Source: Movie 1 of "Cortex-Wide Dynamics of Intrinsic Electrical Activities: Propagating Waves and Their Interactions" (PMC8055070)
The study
The authors image membrane voltage across the dorsal cortex of both hemispheres in lightly anaesthetised mice (pentobarbital), through thinned skull and without stimulation, and analyse how spontaneous activity is organised in space and time.

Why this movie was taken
It illustrates the basic recording and analysis. CaMK2A-tTA;tetO-chiVSFP mice express a genetically encoded voltage indicator (chimeric VSFP Butterfly) in pyramidal neurons; the signal comes mainly from superficial layers (layer 2/3). Wide-field imaging with two cameras ran at 150 Hz; the ratio of the two emissions gives voltage, band-pass filtered to 0.5-4 Hz. One panel shows the two hemispheres side by side from above. Background colour is voltage amplitude (red positive, blue negative, white near zero; bar -5 to 5 ×10^-3). Black arrows are the phase velocity field, computed from phase changes between consecutive frames: direction is the local direction of phase propagation, length is speed. The printed clock runs from 0.00 to 3.00 s. No scale bar or orientation label; which mouse is shown is not stated.

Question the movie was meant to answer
How is spontaneous 0.5-4 Hz voltage activity arranged across the cortex, and how do the voltage map and arrow field change over time?

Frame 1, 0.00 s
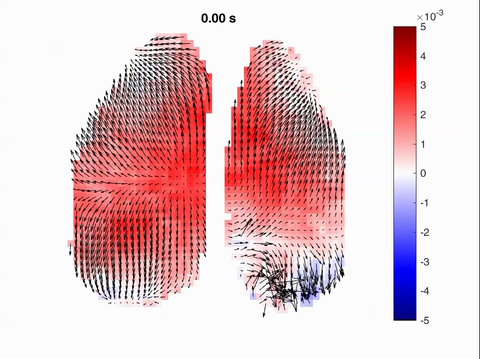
Superficial pyramidal neurons in both hemispheres are in a shared, mostly depolarised phase of a slow oscillation. These cells carry the voltage indicator, so each location reports pooled membrane potential, much of it subthreshold and dendritic, rather than individual spikes. Under light anaesthesia, cortical networks are known to alternate between depolarised, active and hyperpolarised, quiet periods. Recurrent excitation recruits neighbouring cells, inhibition and adaptation end the active period, and long-range, callosal and thalamic connections can coordinate distant areas. The recording asks whether this unstimulated activity rises in unison or travels in organised patterns.

Voltage is positive over most of both hemispheres, but the phase is staggered. In one hemisphere, phase diverges from a mid-hemisphere zone near the midline, where arrows are short: it advances toward the tapered, probably frontal, pole and toward the broad, probably posterior, end. This resembles a source. The other hemisphere also sends phase frontally, but its posterior cortex is near zero or slightly negative, with long, conflicting arrows. Those could mark a genuine complex pattern, or poorly defined phase where the signal is weak. The hemispheres are therefore similar but not mirror images. Because arrows track phase, they need not trace spikes spreading along axons.

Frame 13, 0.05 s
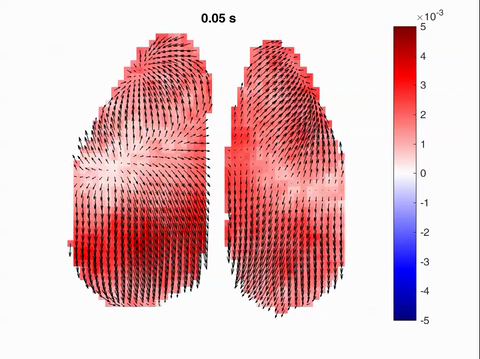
The depolarised phase is splitting into two crests in each hemisphere as mid-hemisphere pyramidal populations, which lead the cycle, pass their peak first. Their voltage falls toward zero while frontal and posterior populations stay positive or climb, and phase diverges from this fading band toward both poles. Waning recurrent drive, through inhibition or adaptation, probably contributes to the fall, but zero in a band-passed signal is not resting potential.

In the first hemisphere, the source centre has moved from near the midline to more lateral cortex, and frontal arrows now converge near the lateral edge, resembling a sink. In the other hemisphere, posterior cortex has depolarised and its conflicting arrows have become a coherent posterior flow. That disorder vanished within about 0.03 s as voltage left zero, favouring poorly defined phase over a lasting complex pattern. The hemispheres now match more closely, consistent with callosal or shared subcortical coordination, though neither is tested here.

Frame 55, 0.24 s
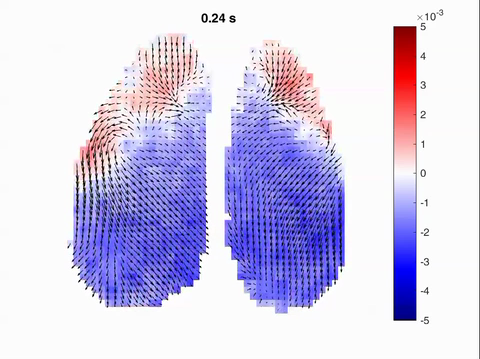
Most pyramidal populations have passed into the hyperpolarised phase, which swept through posterior cortex as a wave. The fading mid-hemisphere band turned negative first, by about 0.09 s, then widened behind the posterior crest, which disappeared at the posterior edge by about 0.21 s. The first hemisphere's posterior cortex fell earlier, so bilateral coordination is not exact synchrony. Sequential withdrawal of recurrent excitation could produce this trailing edge; filtering prevents equating it with a true down state.

Frontal cortex follows a different course. In the second hemisphere, the frontal crest shrank to a lateral strip, which later strengthened. In the first, it lingered with short arrows instead of travelling. Frontal flow has since reversed toward posterior cortex, and positive voltage has extended posteriorly along the first hemisphere's lateral edge, perhaps seeding the next depolarised phase. Arrows now converge near the frontal voltage boundary in both hemispheres, resembling roughly mirrored sinks.

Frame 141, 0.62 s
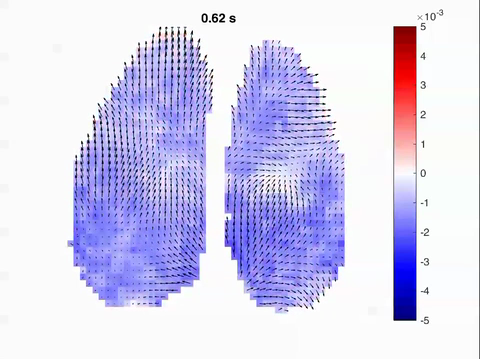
Pyramidal populations completed another depolarised phase and fell back, but the two hemispheres recruited it differently. In the first, depolarisation began at a posterolateral focus with arrows radiating from it (positive by about 0.34 s), joined by a weaker mid-hemisphere patch. In the second, remnants of the frontal crest and of its extension back along the lateral edge merged by about 0.34 s into an oblique band from frontal to mid-lateral cortex. This band swept posteriorly and medially through deeply hyperpolarised cortex, turning the posterior pole positive by about 0.45 s. The frontolateral edge stayed negative until about 0.46 s. Recovery from adaptation probably let local recurrent excitation ignite each start site, with horizontal connections recruiting neighbours; staggered thalamic input could look similar.

By 0.49 s both hemispheres were almost wholly positive, so different routes met in a shared peak. Lateral cortex behind the second hemisphere's wave had already sunk to near zero around 0.45 s before rising again. Repolarisation then led posteriorly, in the first hemisphere from the same posterolateral focus that started the phase, as early recruitment followed by early adaptation would predict. Phase flow turned mainly frontal in the first hemisphere, and frontal and lateral in the second. Now nearly all cortex is negative, except near-zero mid-hemisphere patches.

The first hemisphere's lateral strip, which might have seeded this phase, faded instead.

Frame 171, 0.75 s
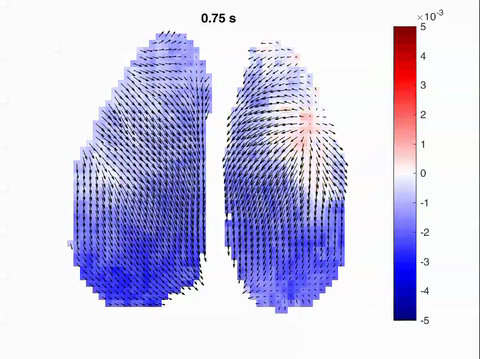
Pyramidal populations passed through a widespread hyperpolarised trough and are starting the next depolarised phase from a lateral focus in each hemisphere. As the near-zero mid-hemisphere patches sank, phase flow slowed and most of it turned from frontal to posterior and medial; the first hemisphere's frontal pole turned last. By about 0.69 s, phase was already spreading from lateral cortex while voltage there was still negative, so the new wave's layout was set before net depolarisation appeared.

The second hemisphere leads: its frontolateral focus rose quickly after 0.71 s and is now positive, with arrows radiating from it. The first hemisphere's more posterior lateral focus has only reached zero, and its posterior pole remains deeply negative. The second hemisphere has now started twice from its lateral side, first along an oblique frontal-to-mid-lateral band and now from a compact frontolateral focus. Lateral cortex may therefore be a preferred initiation zone, perhaps where recurrent excitability recovers early or thalamic drive is strong. The paired lateral sources are similar but offset, suggesting loose bilateral coupling.

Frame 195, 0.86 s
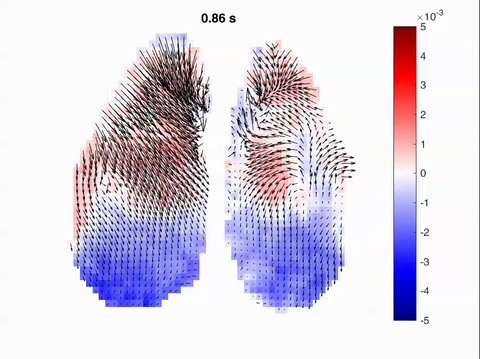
Pyramidal populations in the frontal half of both hemispheres depolarised and are already falling, while posterior cortex stays hyperpolarised. In the second hemisphere, the frontolateral source expanded as the frontal pole also rose; the source peaked around 0.80 s and the frontal pole about 0.02 s later. The source then faded first and is now slightly negative, leaving positive activity frontally and medially; this again fits early recruitment followed by early inhibition or adaptation.

The first hemisphere's frontal half followed about 0.01-0.02 s later. Its lateral edge and frontal cortex rose almost together, so the lateral focus I described did not act as a sole ignition site. Long arrows there indicate near-simultaneous phase. Flow converged frontomedially in both hemispheres by 0.83 s, resembling mirrored sinks, though weak voltage near the midline makes phase less certain there.

The positive front stalled mid-hemisphere. Posterior voltage has become somewhat less negative and arrows still point posteriorly, so recruitment may be delayed or failing, perhaps because those networks remain less excitable.

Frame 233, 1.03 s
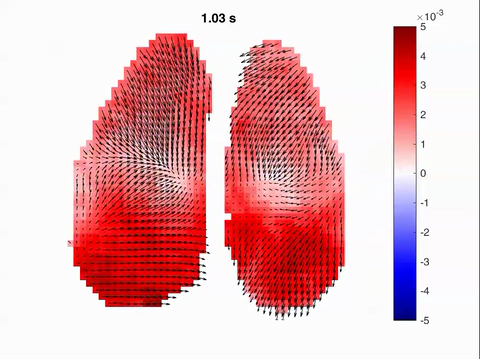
Pyramidal populations across both hemispheres have reached another shared depolarised peak, strongest posteriorly, after frontal and posterior cortex followed different rhythms. The stalled front never crossed mid-hemisphere: it shrank and was nearly gone by 0.92 s while frontal cortex hyperpolarised. Frontal cells were positive again by about 1.00 s, roughly 0.2 s after their last peak, whereas posterior cells had stayed negative through that peak, effectively missing a cycle.

Posterior cortex instead depolarised from lateral foci. In the first hemisphere, the surviving lateral strip strengthened, and from 0.94 s the posterior territory rose quickly with medially directed phase. The second hemisphere's posteromedial edge was last in its posterior half. Lateral horizontal connections may have bypassed the stalled front, but independent thalamic drive is also possible.

Phase from frontal and posterolateral cortex converged mid-hemisphere in both hemispheres, forming similar sinks. That zone was the last to depolarise and remains weakest, so voltage supports the arrows here. It had led the cycle at the start, so it is not a fixed source.

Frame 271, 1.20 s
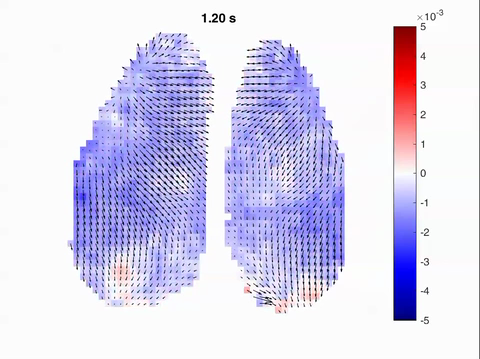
Pyramidal populations across both hemispheres passed their shared peak and repolarised as a roughly mirrored wave from frontolateral cortex toward the midline and posterior pole. First, depolarisation filled the mid-hemisphere gap by 1.05-1.08 s, and the converging flow there gave way to more uniform medial and posterior flow by about 1.12 s. So those sinks were brief meeting zones between out-of-step frontal and posterior cortex.

Frontolateral voltage crossed zero first, near 1.12 s, with phase diverging from it. Most remaining cortex followed by 1.17-1.20 s, the second hemisphere slightly later; only small posterior positive spots persist. Early-recruited frontal networks probably reached inhibition or adaptation sooner, though withdrawal of thalamic drive could look similar. At 0.62 s repolarisation led posteriorly, so the direction is not fixed.

The new hyperpolarised phase is still shallow, with near-zero mid-hemisphere patches. Conflicting arrows at the second hemisphere's posteromedial edge coincide with near-zero voltage, so phase is probably unreliable there.

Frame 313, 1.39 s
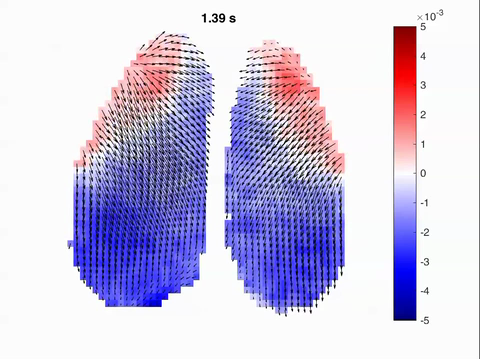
Pyramidal populations are starting a new depolarised phase from frontolateral cortex in both hemispheres, while posterior populations are still sinking into a deep trough. The first hemisphere leads only at the outset: it stayed shallowly negative with slow phase flow until about 1.26 s, then a small spot on its frontolateral edge turned positive. The second, which had hyperpolarised more deeply, followed about 0.05 s later but grew faster, and by about 1.33 s its positive territory was as large. A separate spot farther back on the first hemisphere's lateral edge became positive by 1.32-1.35 s and has joined the frontal focus, so recruitment there was not purely contiguous.

Phase now diverges from these lateral strips toward the midline and posterior pole as roughly mirrored waves. The second hemisphere's second start from a frontolateral focus strengthens the case for a preferred initiation zone, but neither hemisphere consistently leads, which argues against one fixed driver. The earlier repolarisation followed a similar route, so a travelling pattern has persisted across opposite phases, perhaps because early-adapting frontal networks also recover first; repeated thalamic drive remains possible.

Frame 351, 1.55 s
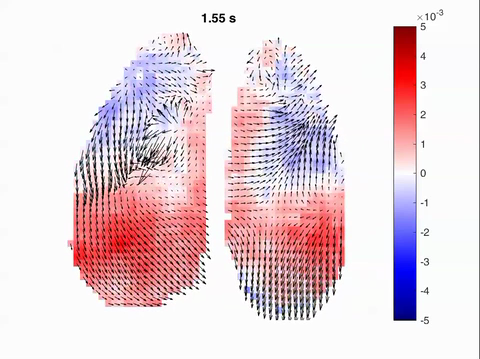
Pyramidal populations carried the frontolateral depolarisation posteriorly in both hemispheres, but as a coherent wave in only one, so the mirrored layout I described did not last. In the first hemisphere, the strip strengthened into an oblique band by 1.47 s. Its frontolateral origin then repolarised while the band moved posteriorly and medially, its rising front reaching the posterior pole by 1.55 s. Recurrent horizontal excitation followed by inhibition or adaptation probably maintains this moving band, though sequential thalamic drive could too.

The second hemisphere's crest weakened largely in place and was near zero by about 1.50 s. A surviving lateral-edge strip then strengthened posterolaterally, and within about 0.06 s much of the deeply hyperpolarised posterior cortex turned positive, while its pole is only nearing zero. This resembles the first hemisphere's earlier lateral bypass of a stalled front.

Its phase flow has now split: posterior cortex still sends phase backward, while medial and mid-hemisphere phase converges on negative frontolateral cortex. The first hemisphere's tangled mid-hemisphere arrows lie near zero voltage, so phase there is doubtful.

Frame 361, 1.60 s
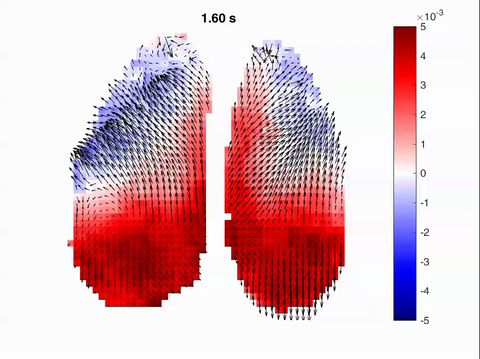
Pyramidal populations in posterior cortex have built a strong depolarised phase in both hemispheres, and activity is now extending frontally along the midline. Posterior voltage nears the top of the scale; the second hemisphere's pole, near zero at 1.55 s, was strongly positive by about 1.58 s. The first hemisphere's posterior cortex also kept rising behind the front that had reached its pole.

In the first hemisphere's frontal half, phase flow reversed within about 0.03 s, from posterior to frontolateral, matching the flow already emerging in the second. The doubtful tangle lay where this turnover began. Medial positive voltage strengthened and spread laterally in both hemispheres, supporting the arrows and restoring a roughly mirrored layout.

Frontolateral cortex, which started this cycle, remains negative, probably still adapted or inhibited. Long-range posterior–medial–frontal connections could carry the return flow, though shared thalamic drive is possible.

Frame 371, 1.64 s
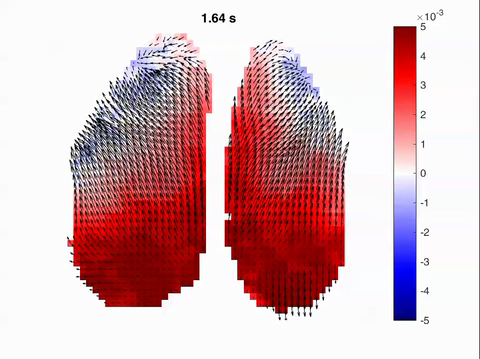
Pyramidal populations are carrying the posterior depolarisation frontally and laterally in both hemispheres, reclaiming frontolateral cortex that had begun this cycle. Mid-hemisphere cortex rose from near zero to clearly positive within about 0.04 s, and the frontolateral negative territory shrank to a shallow strip in the first hemisphere and a small frontal edge in the second. Voltage thus confirms the return flow. Frontal networks probably regained excitability while strong posterior and medial activity supplied excitatory drive, although thalamic input or a locally timed frontal rebound could look similar.

Posterior cortex stays near the top of the scale, so its exact peak is hard to place. In the first hemisphere, its short, mixed arrows turned lateral or frontal, and the small lateral-edge swirl vanished by about 1.61 s as voltage left zero. The second still sends phase to its posterior pole, but the dividing line between frontal and posterior flow has moved backward. The hemispheres therefore share a frontal wave while their posterior phase layouts differ.

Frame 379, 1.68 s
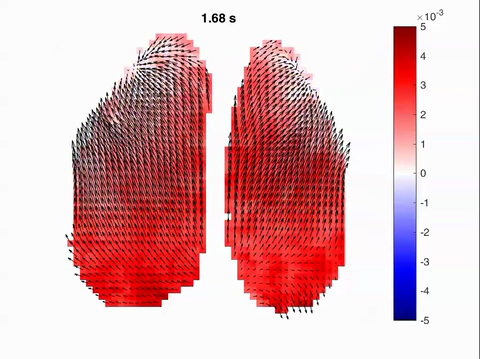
Pyramidal populations have reached a shared depolarised phase across both hemispheres, with the posterior cells past their peak and the frontal cells still rising. Posterior voltage fell from near the top of the scale to a moderate level within about 0.04 s, almost equally in the two hemispheres. In the second, mid-hemisphere cortex now matches posterior cortex; in the first, posterior cortex is still the more depolarised. The peak is therefore moving frontally, as a travelling wave would, and is further along in the second hemisphere. Inhibition or adaptation after strong posterior activity probably drives the fall, though waning thalamic input could too.

Frontolateral cortex is last to depolarise: the first hemisphere's negative strip vanished by about 1.67 s, and the second's edge only now reaches zero. Phase from the frontal pole meets the frontal wave there, forming roughly mirrored sinks. The zone that started this cycle now ends its return sweep.

The second hemisphere's backward flow has shrunk to its pole as neighbouring arrows turned lateral, bringing the posterior layouts closer.

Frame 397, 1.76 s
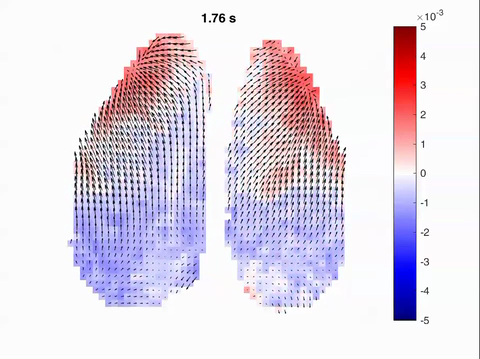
Pyramidal populations are repolarising behind the frontal wave, leaving depolarisation mainly in the frontolateral cortex it reached last. Posterior and mid-hemisphere voltage fell through zero, while the frontolateral edges rose from near zero to clearly positive. The negative territory extended frontally, earliest along the midline and furthest in the first hemisphere, so repolarisation roughly retraces the earlier posterior-medial-frontolateral route. Recruitment followed by local inhibition or adaptation would explain this matched sequence, though thalamic input ending in the same order could too. The frontolateral sinks now lie in strongly positive cortex, so weak signal is an unlikely explanation for them.

The fall did not start at the posterior pole: a band just frontal to it crossed zero first, by about 1.73 s, most clearly in the second hemisphere, whose pole still sends some phase backward and remains near zero. Apart from that pole, posterior cortex crossed zero within about 0.01 s in the two hemispheres, so neither clearly led. Posterior hyperpolarisation is still shallow, and short arrows there indicate slow phase flow.

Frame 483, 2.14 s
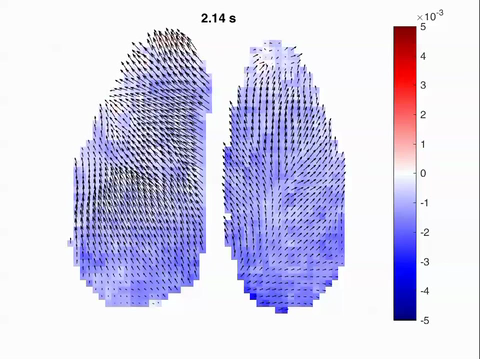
Pyramidal populations went through a shared trough and attempted another depolarised phase, which succeeded in the first hemisphere's frontal half but nearly failed in the second hemisphere. By 1.82 s the frontolateral remnants had repolarised. Around 1.88 s, with both hemispheres still negative, phase was already diverging from the first's lateral edge, its most negative spot, and from the second's frontal half.

By 1.95 s the first hemisphere had a lateral and a weaker frontomedial source. Both turned positive by 2.01 s and had merged by 2.08 s into strong frontal depolarisation with frontally directed phase. Its posterior cortex reached only about zero, again missing a cycle. Two local ignitions joined by horizontal excitation would fit, though patchy thalamic drive could too.

The second hemisphere's sources produced only weak, patchy depolarisation, so its tangled arrows near 2.01 s are doubtful. By 2.08 s it was mostly negative, deepest at its posterior pole. The first then repolarised within about 0.06 s, its frontal pole last. Paired sources with such unequal outcomes suggest that bilateral coupling coordinates timing better than recruitment strength.

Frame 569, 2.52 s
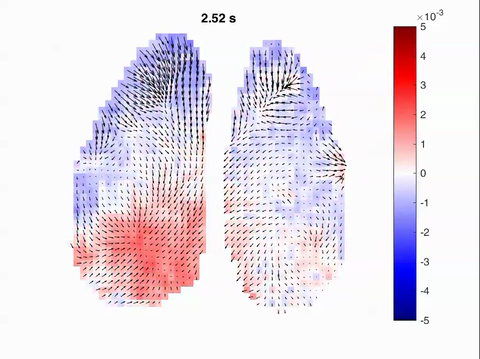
Pyramidal populations ran a full depolarised phase that expanded from mid-hemisphere cortex, led by the second hemisphere, and now only the first hemisphere's posterior cortex remains clearly depolarised. A compact focus in the second hemisphere reached zero by 2.20 s with phase radiating from it, while the first was still wholly negative. The first's mid-hemisphere followed by about 2.27 s, and both were mostly positive by 2.33 s. Posterior cortex became the strongest part of both, peaking near 2.35 s in the second and 2.41 s in the first. Having barely depolarised last cycle, the second hemisphere's networks were probably less adapted, though thalamic drive could also set the lead.

Repolarisation only partly followed the recruiting wave. In the second hemisphere, weakly recruited frontolateral cortex turned negative first, by about 2.37 s, then the mid-hemisphere start zone by 2.42-2.46 s; in the first, a lateral mid-hemisphere spot led by about 2.43 s with phase diverging from it. Frontal patches stayed positive until about 2.49 s. In the first hemisphere, phase now converges on the posterior remnant. The second is near zero, making its tangled lateral arrows doubtful.

This mid-hemisphere start weakens my case for a preferred frontolateral initiation zone.

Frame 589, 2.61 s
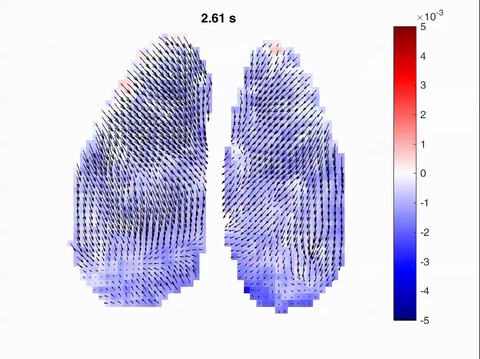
Pyramidal populations in both hemispheres have entered a shared hyperpolarised phase, and frontolateral cells are already recovering while posterior cells still sink. The first hemisphere's posterior depolarisation collapsed from its edges within about 0.06 s, and its posterior cortex was fully negative by about 2.59 s. Its frontal cortex was deepest around 2.56-2.57 s, then its frontolateral edge rose to near zero with a few weakly positive spots, so the trough itself is travelling backward. In the second hemisphere, the frontal tip is recovering while the posterior pole deepens.

Phase now runs posteriorly and medially as roughly mirrored flow. Long arrows over most cortex mean small phase differences, so much of it is nearly in step; short arrows at the posterior poles mark slower flow. The second hemisphere's doubtful lateral tangle disappeared as voltage left zero.

Early frontolateral release from adaptation or inhibition would explain this order, though thalamic drive could too. If these spots expand, they would partly restore the case for a frontolateral initiation zone.

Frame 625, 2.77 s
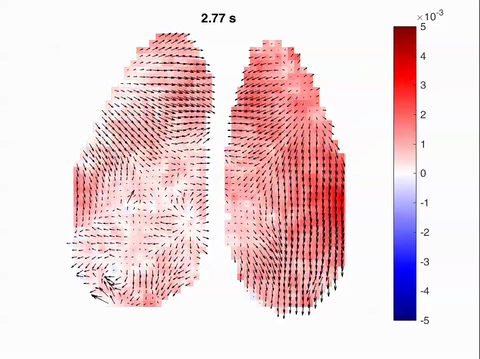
Pyramidal populations started a new depolarised phase frontolaterally in both hemispheres, but carried it as a strong wave into posterior cortex only in the second. The weak spots I noted became continuous strips by 2.64 s, partly restoring the case for a preferred frontolateral initiation zone. In the second hemisphere, depolarisation spread medially and along the lateral edge, and almost all posterior cortex was positive by about 2.75 s. Its strongest activity now lies farther back laterally, while frontolateral voltage declines and the posterior pole is only weakly positive. Horizontal excitation followed by inhibition or adaptation fits this moving peak, as would sequential thalamic drive.

The first hemisphere's frontal half rose strongly, then faded from its lateral edge by 2.77 s, but its posterior cortex became only weakly and patchily positive. Those networks had depolarised last in the previous cycle, so they were perhaps still less excitable. Phase there broke into tangles near zero voltage; a later posteromedial source-like pattern is orderly, but its centre remains near zero, so it is uncertain.

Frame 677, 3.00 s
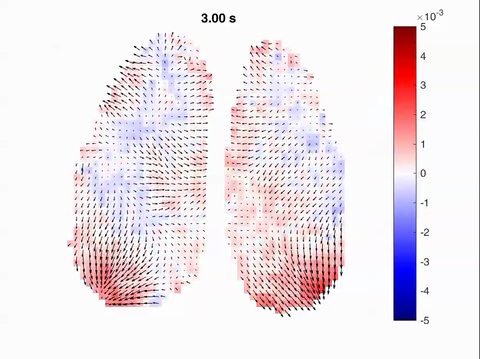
Pyramidal populations repolarised only shallowly, then entered a second, weaker depolarised phase without a deep trough, and it now survives mainly as posterolateral foci in both hemispheres. Frontolateral cortex fell first. The second hemisphere's lateral peak weakened before reaching the posterior pole.

By 2.89 s voltage was near zero over much of cortex, making the tangles there doubtful. Two territories never turned negative: most of the second hemisphere's posterior cortex and the first's mid-lateral edge. The first's posterior cortex and both mid-hemispheres, having dipped only slightly, became positive again by 2.91-2.93 s, and tangles gave way to orderly flow as voltage rose. Medial activity faded while posterolateral cortex kept rising, with phase converging there as roughly mirrored sinks; clear positive voltage supports them. Incomplete adaptation may have let residual lateral and posterior activity re-excite neighbours, though shared thalamic or callosal drive would also explain the hemispheres realigning.

Over three seconds, start sites, leading hemisphere and direction all changed: frontolateral cortex is a recurrent starting zone, not an obligatory one.

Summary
Superficial pyramidal neurons share slow depolarised and hyperpolarised phases across both hemispheres. Recurrent and horizontal excitation probably recruits neighbours, inhibition or adaptation probably ends each phase, and callosal or thalamic input may coordinate the hemispheres; none of these was tested. At 0.00 s most cortex was depolarised; hyperpolarisation then spread mainly posteriorly by 0.24 s. By 0.49 s the hemispheres had reached a shared peak by different routes, from a posterolateral focus in the first (left-hand) and an oblique frontal-to-mid-lateral band in the second. At 0.79-0.86 s frontal cortex depolarised while posterior cortex stayed negative, then posterior cortex joined a bilateral peak near 1.03 s. From 1.39 to 1.55 s frontolateral depolarisation travelled posteriorly, as a clear wave only in the first hemisphere; from 1.60 to 1.76 s activity returned frontally, first along the midline. Around 2.08 s mainly the first hemisphere's frontal half depolarised. A mid-hemisphere start in the second followed at 2.20 s, frontolateral starts at about 2.62 s, and weak activity retreated to posterolateral foci by 3.00 s.

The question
Spontaneous 0.5-4 Hz activity forms broad, smoothly graded territories, often roughly mirrored across the midline, rather than uniform oscillation or random patches. Averaged over each hemisphere, the two voltages correlate at about 0.94 without a measurable lag, so the differences between sides lie mostly in route and strength. The phase pattern switches within tens to hundreds of milliseconds among directed flow, source-like divergence and sink-like convergence. Examples are divergence at 0.00 s, frontal-posterior opposition at 0.86 s, differing hemispheric flow at 1.55 s, mostly frontal flow at 2.14 s and paired posterolateral sinks at 3.00 s. Tangled arrows mostly coincide with near-zero voltage, so they are weak evidence for complex waves. The movie answers clearly for this recording but only partly in general: three seconds cannot establish pattern frequencies, preferred sites or causes, and anatomical orientation is inferred.

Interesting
1. Frontolateral cortex started depolarisation repeatedly (about 0.75, 1.26 and 2.62 s), but other phases began along mid-lateral or posterolateral cortex (0.34 and 0.92 s) or mid-hemisphere (2.20 s). In related mouse recordings under barbiturate, large slow waves fell into a few motifs arising from somatosensory or visual areas (PMC5401891), so these sites may reflect such areas, though none is mapped here. The zone may recover excitability early or receive strong thalamic drive. Confidence: moderate that it recurs, low on cause. Test: map sources in long, area-registered recordings from several mice, then silence this zone or its thalamic input.

2. Posterior cortex failed to depolarise with frontal cortex near 0.80 s and, in the first hemisphere, near 2.08 s. Local refractoriness could make it skip cycles. Confidence: moderate for the pattern, low for mechanism, because filtering can alter apparent cycles. Test: inspect unfiltered voltage with laminar recordings and deliver optogenetic pulses at different phases.

3. The hemispheres often shared timing but differed in strength or route, and the lead alternated (second by about 0.02 s near 0.78 s and 0.06 s near 2.2 s; first by about 0.05 s near 1.5 s). Coupling may coordinate timing more than recruitment. Confidence: moderate for the asymmetry, low for coupling. Test: compare lags and amplitudes before and after reversible callosal silencing.

